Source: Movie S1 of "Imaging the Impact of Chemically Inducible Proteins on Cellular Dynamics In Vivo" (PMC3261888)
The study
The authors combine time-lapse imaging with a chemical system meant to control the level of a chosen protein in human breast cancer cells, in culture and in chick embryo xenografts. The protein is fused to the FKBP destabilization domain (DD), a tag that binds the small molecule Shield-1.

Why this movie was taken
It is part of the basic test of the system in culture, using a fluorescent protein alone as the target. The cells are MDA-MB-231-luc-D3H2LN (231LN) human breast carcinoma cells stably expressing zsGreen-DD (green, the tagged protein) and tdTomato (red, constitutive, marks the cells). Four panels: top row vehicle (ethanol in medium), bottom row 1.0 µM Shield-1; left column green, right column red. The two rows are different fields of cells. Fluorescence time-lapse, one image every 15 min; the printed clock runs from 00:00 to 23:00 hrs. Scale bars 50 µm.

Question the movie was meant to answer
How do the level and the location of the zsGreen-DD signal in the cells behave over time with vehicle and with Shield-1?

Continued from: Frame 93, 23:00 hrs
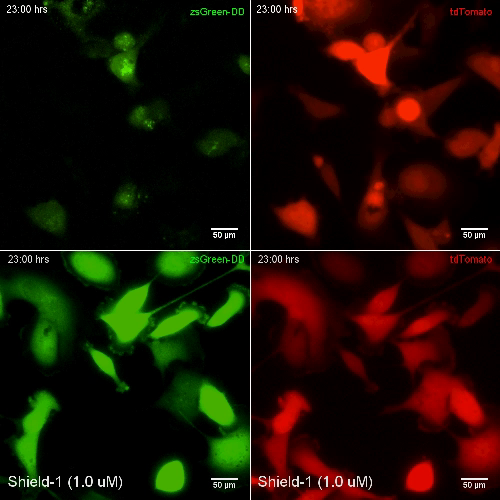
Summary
These breast carcinoma cells make stable tdTomato and zsGreen-DD, whose destabilization domain is known from other work to send it to the proteasome unless Shield-1 binds (PMC4493054). Under Shield-1, zsGreen-DD roughly doubles by 02:45 and keeps climbing, quickest to 08:00, then more slowly and unevenly, reaching its highest level at 23:00; tdTomato stays level, so thickness alone cannot explain the gain. No plateau is shown: clipped signal grows from none before 06:00 to about 5% of the cell area by 08:00 and about a quarter at 23:00, and bright cells enter the field. The tdTomato-poor cell passes zsGreen-DD to both apparent daughters at 13:00, which part by 18:00. The contacting island meanwhile loosens into polarized, ruffling cells that shed tails around 19:15.

Under vehicle, synthesis never visibly outpaces loss: zsGreen-DD fluctuates with cell shape but ends no higher than it began, weak and often punctate despite strong tdTomato. The residue persists through spreading, reversible blebbing and probable divisions (12:00, 18:30, and less certainly 21:00).

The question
With vehicle, zsGreen-DD stays low, as weak diffuse signal plus clustered puncta (00:00, 09:00, 15:00, 19:30, 23:00). With Shield-1, it rises within hours and goes on rising, mainly diffuse through cell bodies and reaching ruffled edges (compare 00:00 with 09:00, 15:00 and 23:00). Nuclear exclusion is supported in one vehicle cell: its zsGreen-DD ring around a tdTomato-filled centre turns even at 17:30, an hour before it divides, as nuclear-envelope breakdown predicts; a nuclear marker would settle it.

The movie answers clearly for the direction of change and broad location, but only partly for kinetics and mechanism. The fields differ, the two rows are displayed on different intensity scales, cells move in and out, bright signal clips, and degradation is not measured. Change within each row is therefore the firm evidence. No Shield-1 removal is shown, so reversibility is untested.

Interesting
1. Persistent puncta. One vehicle cell keeps clustered zsGreen-DD through repeated reshaping, and the study's vehicle movie in the embryo also shows a few lasting puncta. Few are evident under Shield-1, though diffuse signal could mask them. They may be aggregates, as tetrameric DsRed forms in mice (PMC5342341), or lysosomes holding protein that escaped the proteasome. Persistence: confident; identity: unknown. Test with LAMP1 and p62 labelling, bafilomycin and proteasome inhibition.

2. Uneven response to one dose. Under Shield-1, a mobile tdTomato-rich cell stays almost without zsGreen-DD, while a tdTomato-poor cell is among the brightest. Reporter expression probably differs, but turnover could too. Difference: confident; cause: tentative. Test by combining single-cell tracking, zsGreen mRNA FISH and proteasome inhibition.

3. Slow mitoses in both fields, one perhaps failing. A Shield-1 cell stays round from about 00:30 to 06:15 before forming two cells. Two vehicle cells do so from 08:00 to 11:45 and 18:15 to 20:45, whereas others divide within about an hour, so Shield-1 is not needed for the delay. The last vehicle pair looks like one oval by 22:15, suggesting furrow regression or overlap. Slow rounding: fairly confident; failure: low confidence. Strong illumination prolongs mitosis in other human cells (PMC10620154). Test with H2B and membrane markers at varied light doses.

